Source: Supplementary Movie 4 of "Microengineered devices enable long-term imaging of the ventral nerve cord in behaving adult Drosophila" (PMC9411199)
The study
The authors build tiny devices for adult Drosophila: a soft implant that pushes thoracic organs aside, a clear window that closes the thorax, and a stage for re-tethering the fly. They use them to image the ventral nerve cord (VNC) in behaving animals.

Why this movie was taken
It is a test of repeated functional recording in one female, implanted 5 days after eclosion. GCaMP6f (calcium sensor, brighter when calcium rises) and tdTomato (anatomical marker) are expressed throughout the nervous system; Act88F:Rpr degrades the indirect flight muscles. Colours are not defined in the text; presumably cyan is GCaMP6f and red is tdTomato. Columns: 1, 5 and 10 days post-implantation (dpi). Top: two-photon images of one horizontal plane of the prothoracic neuromere, each an average of three images, acquired at 10.7 frames per second. Bottom: side view of the tethered fly, filmed simultaneously at 80 frames per second. Playback speed and scale are not given.

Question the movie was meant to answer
Can VNC signals be recorded in the same fly on these three days, and how do they relate to what the fly is doing?

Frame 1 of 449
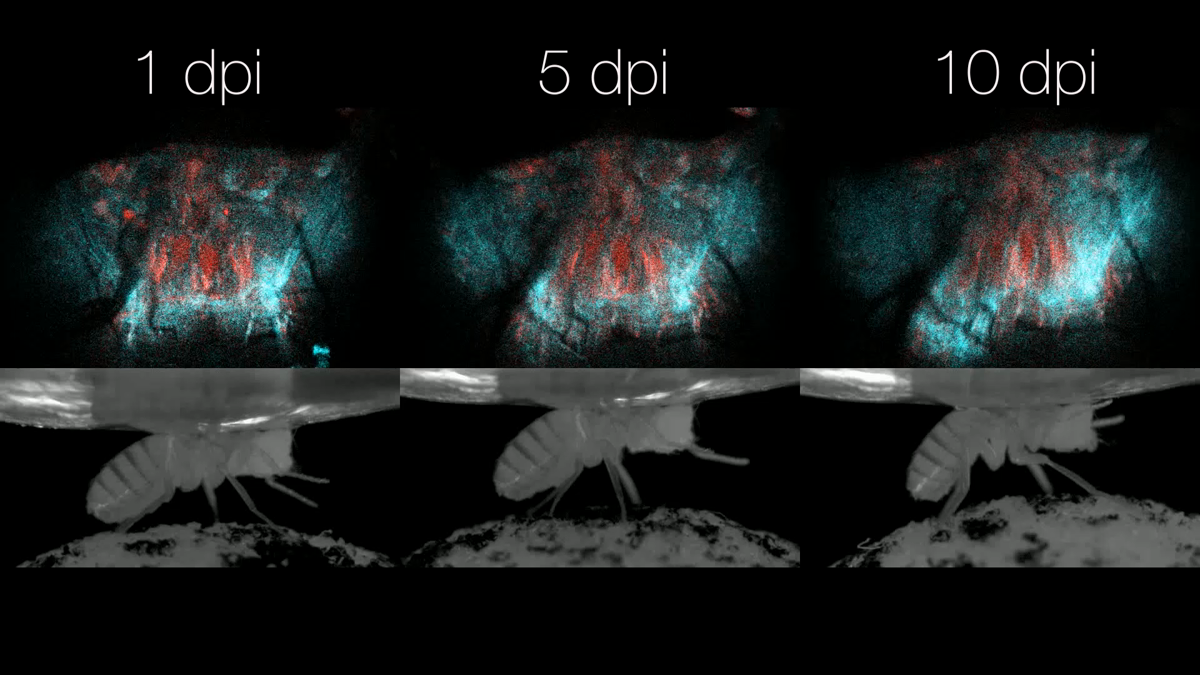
The prothoracic neuromere is the part of the fly's nerve cord that runs the front legs. In each half, leg neuropil brings together sensory input from the limb, descending commands from the brain, local interneurons and the motor neuron dendrites that drive leg muscles; intersegmental neurons link it to the circuits for the other legs. Because GCaMP6f is expressed throughout the nervous system, its signal pools calcium from all these cells, while tdTomato, independent of calcium, gives an anatomical reference. The experiment asks whether this pooled activity still follows behaviour in one fly as the days pass after implantation.

In all three sessions the neuromere remains recognisable: tdTomato marks lengthwise streaks near the midline, probably axon tracts, flanked by broad GCaMP6f-bright neuropil. The tethered fly has legs on the ball at 1 and 5 dpi, with a foreleg reaching forward; at 10 dpi a limb seems to be held up in front of the head. GCaMP6f is brightest at 10 dpi, especially on one side, which could mean higher calcium during leg movement. However, sensor accumulation or a slightly different tilt or depth of the plane could do the same, so one frame cannot establish activity. Rises and falls within each session, matched to the legs, will be the real test.

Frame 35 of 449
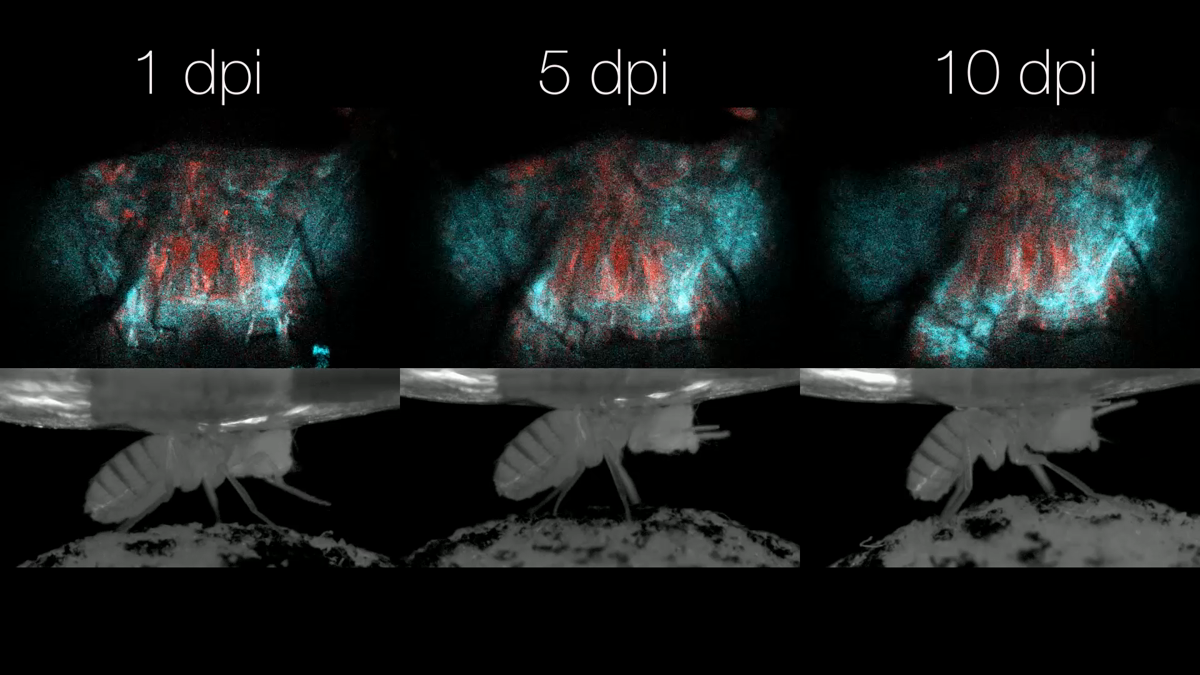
The fly is probably grooming with its front legs in all three sessions. At 5 and 10 dpi the forelegs repeatedly swing between the head and a paired position out in front, as in head sweeping and leg rubbing, while the other legs stay planted. At 1 dpi the strokes are smaller, ending with one foreleg lowered. The prothoracic circuits are therefore driving the front legs and receiving their touch and joint feedback.

At 10 dpi the bright GCaMP6f patch beside the midline tracts fades early, and the outer neuropil on that side brightens at the end as a foreleg rises again. The tdTomato tracts hardly move, so part of the opening brightness was probably transient calcium rather than accumulated sensor. At 5 dpi the lateral neuropil brightens modestly; at 1 dpi it barely changes. Grooming strokes outpace the averaged images and GCaMP6f's decay, so pooled calcium should follow bouts better than individual strokes; small shifts in depth could still contribute.

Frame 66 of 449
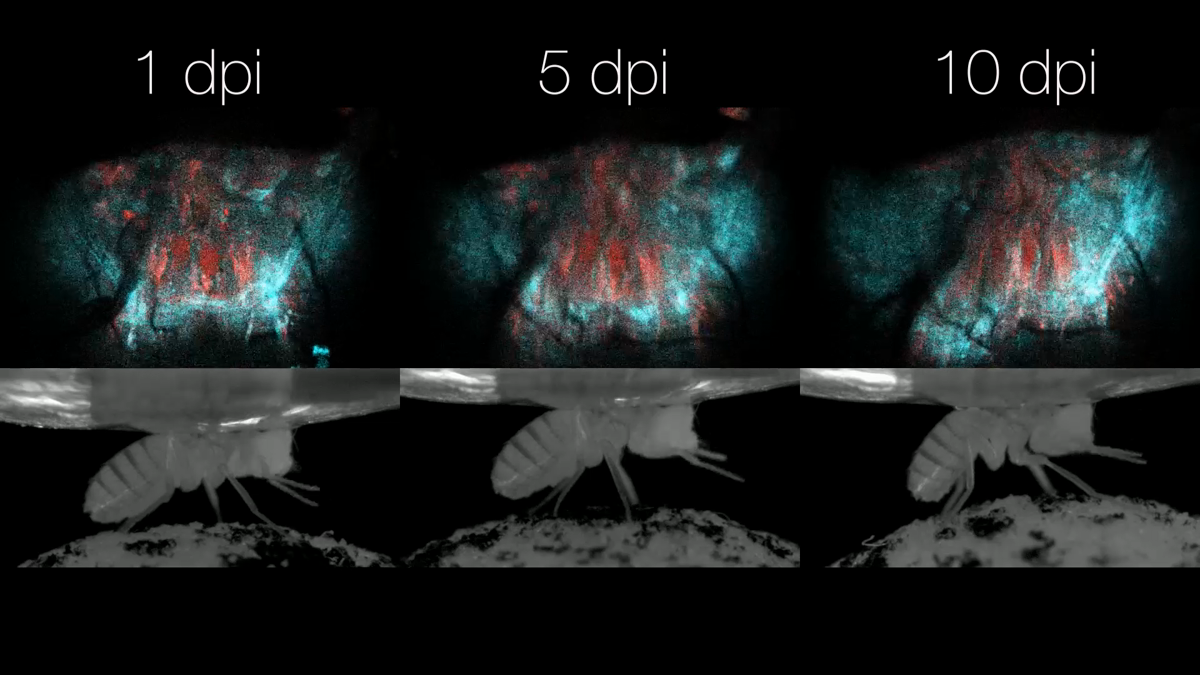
The prothoracic circuits keep driving foreleg grooming, and calcium is now redistributing within the neuropil rather than rising everywhere. At 5 dpi, GCaMP6f brightens in a patch beside the ends of the midline tracts and in a small lateral spot, and both stay bright while the forelegs move between the head and a lower, extended position. The opposite lateral neuropil dims. This persistence fits calcium pooled over several strokes, and the patch may hold interneurons or sensory terminals engaged during the bout.

At 10 dpi, the forelegs go from head height to extended together in front, probably rubbing. GCaMP6f spreads through the neuropil on the already brighter side, while the patch across the midline weakens. At 1 dpi, the changes are smaller: a fine process near the midline and the band joining the two halves brighten, as both forelegs end up out in front. The tdTomato tracts largely hold their place, favouring calcium, although slight depth shifts could contribute to the last changes.

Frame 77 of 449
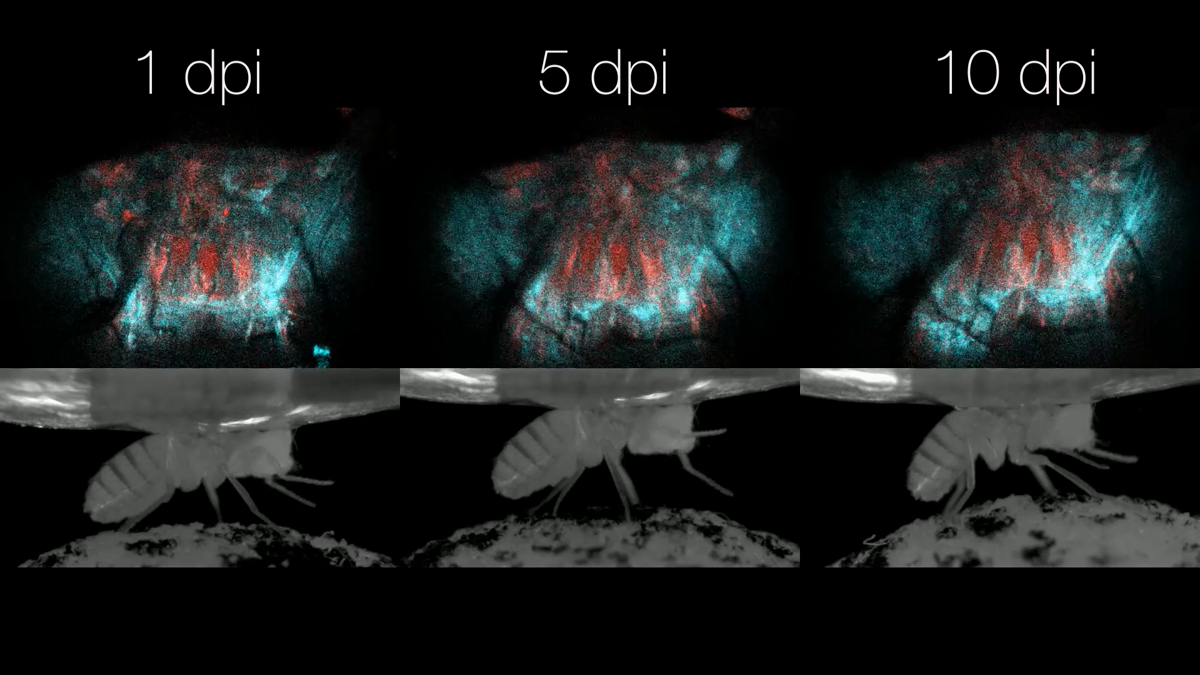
At 5 and 10 dpi, the fly completes another foreleg cycle, drawing both legs back to the head and then extending them in front again, while its middle and hind legs stay planted. This fits alternation between head sweeping and leg rubbing. At 10 dpi, prothoracic calcium shifts with it: the already bright lateral neuropil peaks broadly as the forelegs rise to the head, then partly dims as they extend, while GCaMP6f strengthens in the band across the midline at the tract ends and in the patch on the other side. That band may contain commissural neurons coordinating the two forelegs, or sensory terminals driven by leg contact; pan-neuronal labelling cannot separate them.

The plane seems to shift slightly during head contact. However, the tdTomato tracts are similarly placed at the start and end, both with forelegs extended, so the brighter band is probably calcium. At 5 dpi, the patch by the tract ends stays active; at 1 dpi, strokes and signal change little.

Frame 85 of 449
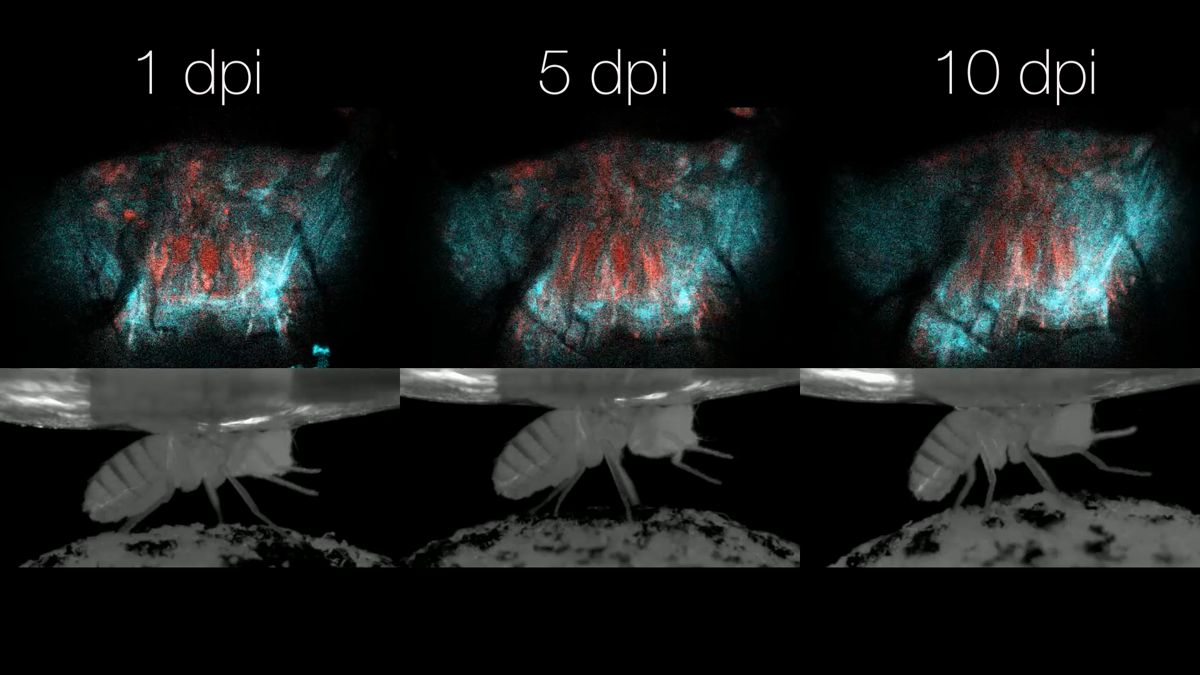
At 10 dpi the fly breaks its planted stance. The forelegs first come together in front, then swing up side by side as the middle and hind legs take new positions and the ball's surface pattern shifts beneath them. One foreleg then reaches down and forward while the other stays raised. This fast change, after a slower rubbing phase, suggests a postural step or the start of walking, although one step cannot establish sustained walking. It would require prothoracic circuits to coordinate with the middle- and hind-leg circuits, probably through intersegmental and descending neurons.

GCaMP6f does not rise everywhere with the step: neuropil beside the tract ends on the brighter side stays strong, while the patch across the midline weakens somewhat. The tissue outline and tdTomato tracts also shift slightly, so movement may explain part of this. At 5 dpi the forelegs lower together as the patches beside the tract ends dim modestly, while at 1 dpi small foreleg strokes continue with little calcium change.

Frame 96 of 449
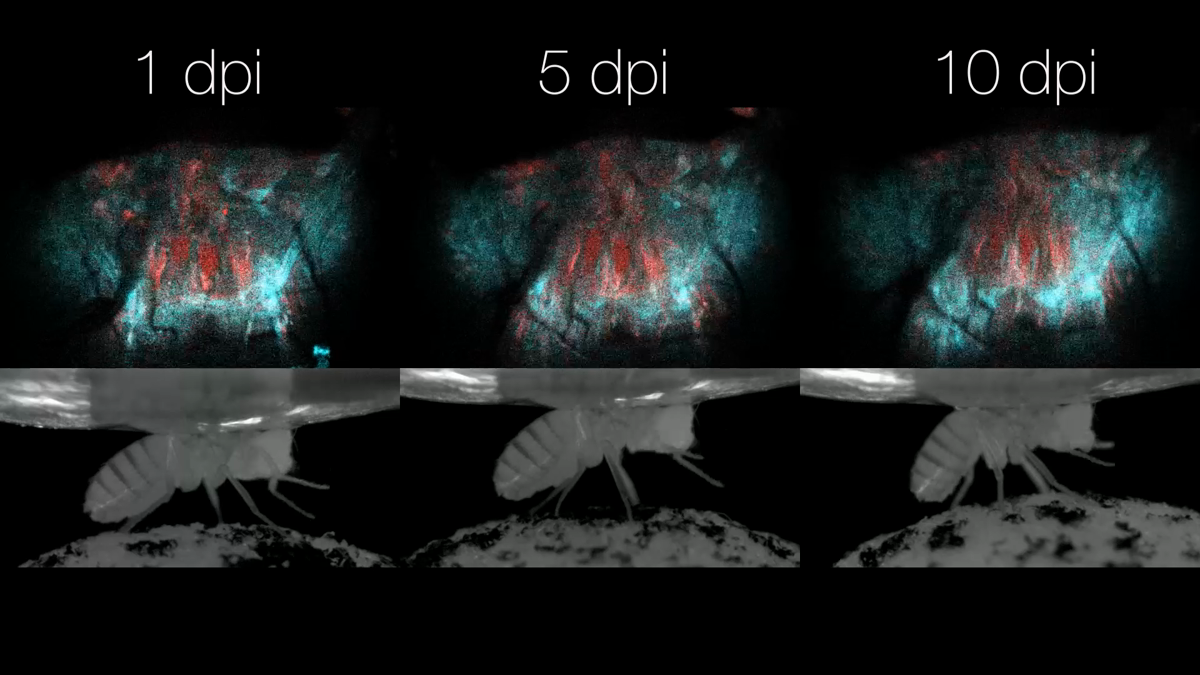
At 10 dpi the fly returns to foreleg grooming after its postural adjustment. The lowered foreleg quickly rejoins the raised one, both are held side by side at head height, and then they drop together below the head. The middle and hind legs settle and stay planted, so the earlier step now looks more like a brief change of stance than the start of walking. Prothoracic circuits have probably gone back to moving the two forelegs as a pair while the other segments hold posture.

GCaMP6f stays strong beside the tract ends on the brighter side throughout, and the lateral neuropil there climbs only slightly. The clearest change is across the midline, where signal is redistributed: the patch nearest the tracts brightens by about 15%, starting before the forelegs drop, while the patch just behind it dims. This could be a switch between neuron groups, but the tissue edge and furrows change shape as the legs drop, so part of it may be movement.

At 5 dpi the forelegs come together, probably rubbing, then separate. Lateral neuropil and the connecting band dim while the tract-end patches remain active. At 1 dpi, small strokes continue with almost no calcium change.

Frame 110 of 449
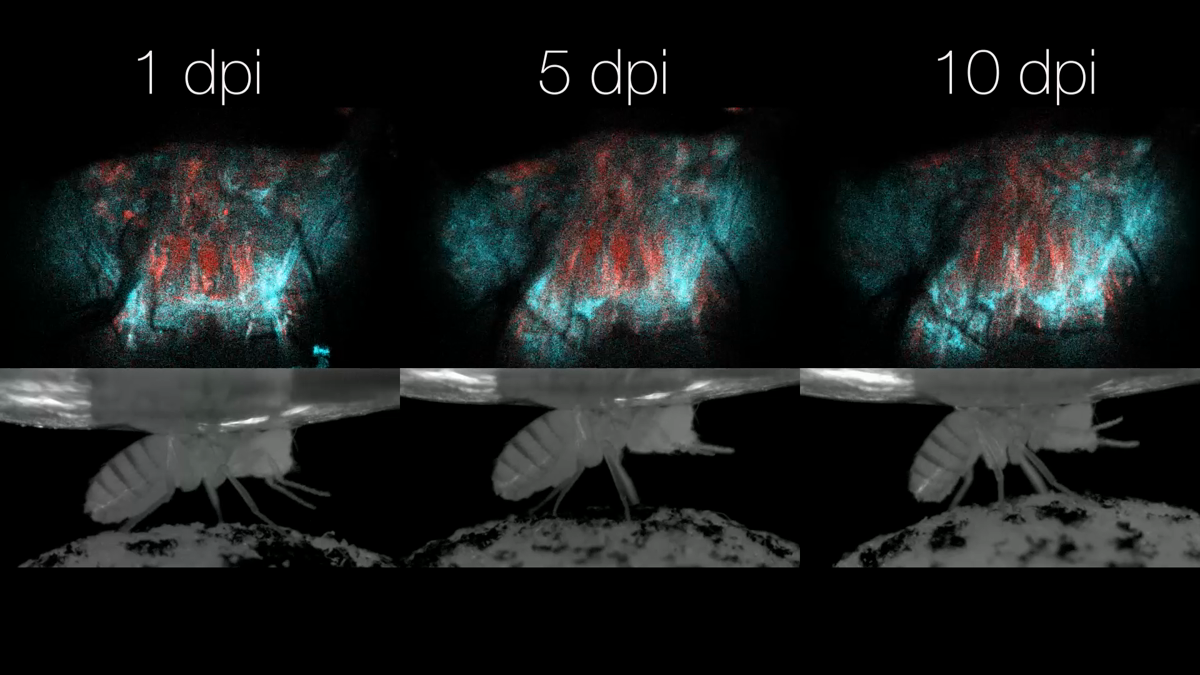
At 5 dpi the fly shifts its foreleg grooming up from the low position to head level, and prothoracic calcium climbs with it. The forelegs lift out in front, fold back to the head, then extend again and lower together, while the middle and hind legs stay planted. GCaMP6f first brightens beside the tract ends on one side, then spreads forward along the adjoining neuropil. Across the midline, a compact patch in the connecting band strengthens later, and the lateral neuropil on that side rises by about a fifth. All remain bright as the stroke reverses, as expected if calcium accumulates over a bout. The tracts shift slightly as the legs reach the head, but the rise remains when that shift is allowed for, so much of it is probably neural activity, perhaps from motor neuron dendrites, premotor interneurons and leg sensory terminals together.

At 10 dpi, the forelegs again alternate between head and extension, ending separated. Lateral neuropil dips briefly each time the tissue jumps with the stroke and ends no brighter than it began, while the tract-end patches stay active. At 1 dpi, smaller foreleg strokes still bring little calcium change.

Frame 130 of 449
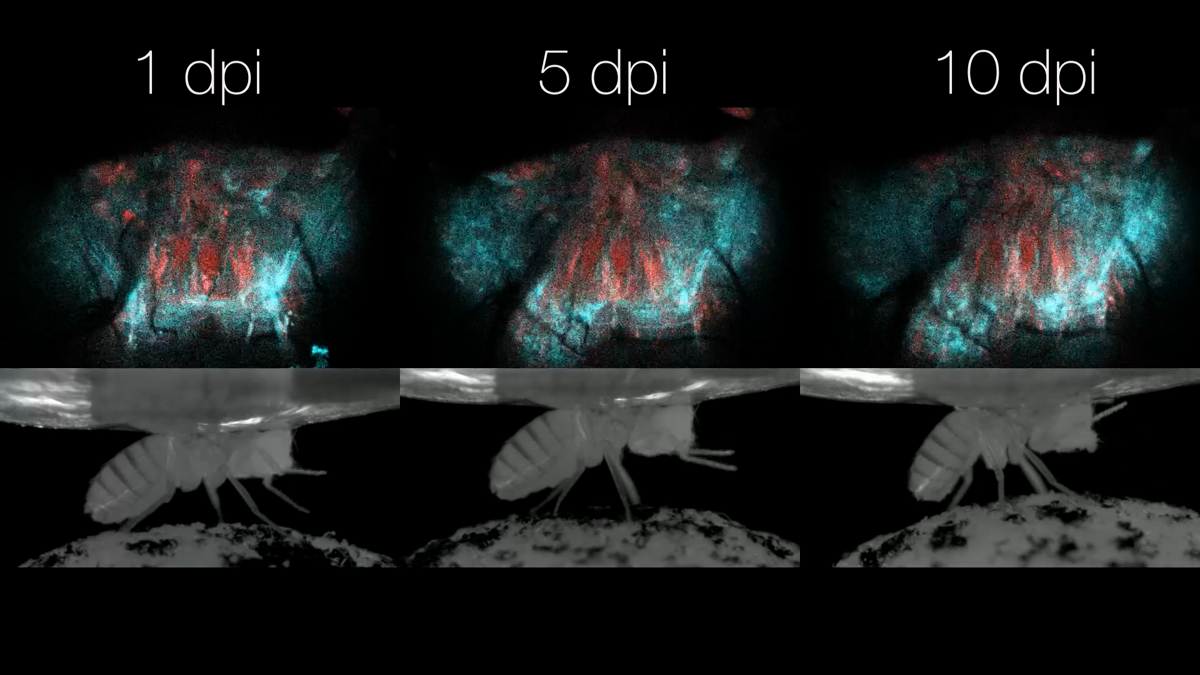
At 5 dpi foreleg grooming continues while prothoracic activity moves from one region to another, so it does not simply follow whether the forelegs are moving. The forelegs fold to the head and extend repeatedly, then stay out in front, first lowered and then side by side. GCaMP6f beside the tract ends declines by about a tenth across these strokes, shrinking from a broad patch to a narrow strip along the neuropil's edge, while the compact patch in the connecting band dims less. Over the same strokes the lateral neuropil on one side keeps rising, peaks partway through, and then eases back only a little. The neurons beside the tract ends may be tied to one part of grooming, such as the lift to head level, with other leg neurons recruited longer. However, the tissue shifts forward and back during the head contacts, so some of this exchange may be a change of plane.

At 10 dpi the forelegs rise high against the head, extend, then return to it. The lateral neuropil brightens most at the last return, as in an earlier head sweep, but the tissue shifts then too, so part of the rise may be a change of plane. At 1 dpi, foreleg strokes again bring little calcium change.

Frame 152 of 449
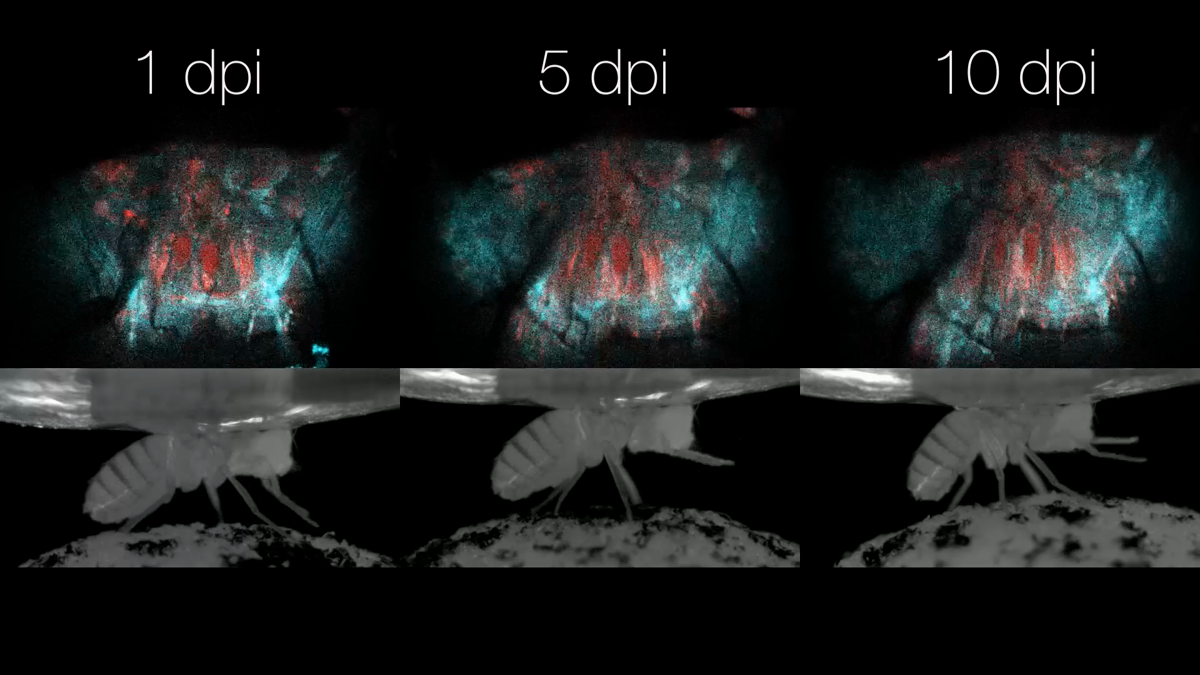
At 10 dpi prothoracic calcium subsides as the fly goes from a head sweep to foreleg strokes out in front, probably rubbing. The forelegs leave the head quickly, extend together and move up and down, ending separated. GCaMP6f falls more slowly over these strokes, most clearly in the patch across the midline, the connecting band and the lateral neuropil, while neuropil beside the tract ends on the brighter side stays active. The tdTomato tracts drift back slightly as the legs leave the head, so a change of plane may add to it, but most of the decline is probably calcium falling as those neurons receive less drive. This supports stronger recruitment during head contact than during rubbing.

At 5 dpi the forelegs return briefly to the head, then extend and come together. The neuropil beside the tract ends stops fading and recovers slightly; rubbing itself may sustain it. At 1 dpi both forelegs sink toward the ball and move less, and lateral neuropil dims by about a sixth, more than the connecting band does. The smaller drive to lower, slower strokes probably accounts for this.

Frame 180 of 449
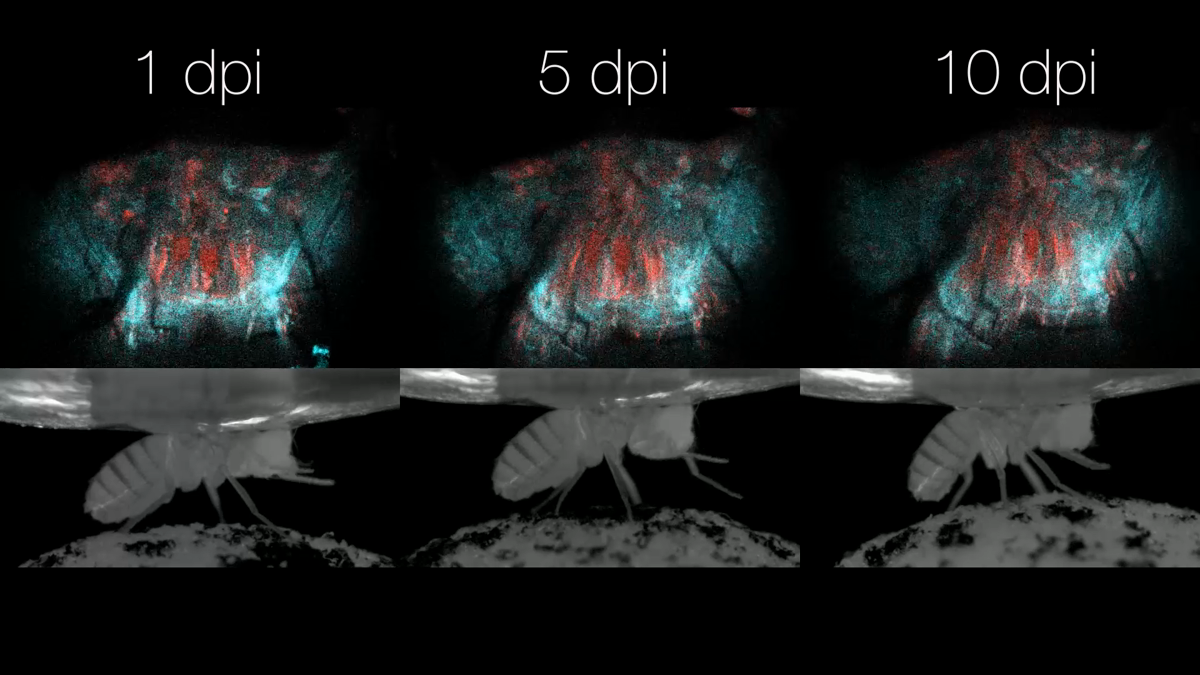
At 1 dpi the fly briefly gives up foreleg grooming, and prothoracic calcium dips with it. Both forelegs come down to the ball and only shift a little there, then lift together and stroke in front again at the end. Lateral GCaMP6f sinks by about a fifth while the legs are down, the tract-end patches and connecting band much less, and all begin to recover as the forelegs rise. The tissue moves slightly with the lowered posture, but the dip survives allowing for that, so it is probably reduced leg drive and contact feedback.

At 10 dpi the forelegs keep working out in front, mostly extended, and finally draw lower. The signal divides: GCaMP6f beside the tract ends on the brighter side builds into a broad patch, as does a smaller one across the midline, while lateral neuropil on both sides, the connecting band and the posterior opposite patch go on fading. Rubbing may engage the tract-end neurons but fewer leg neurons than head contact does. The tissue slides by a noticeable amount over these strokes, so part of the exchange may be a change of plane.

At 5 dpi the tract-end patches strengthen a little through extended strokes, and the head turns or tilts at the end, perhaps to present another surface to the forelegs.

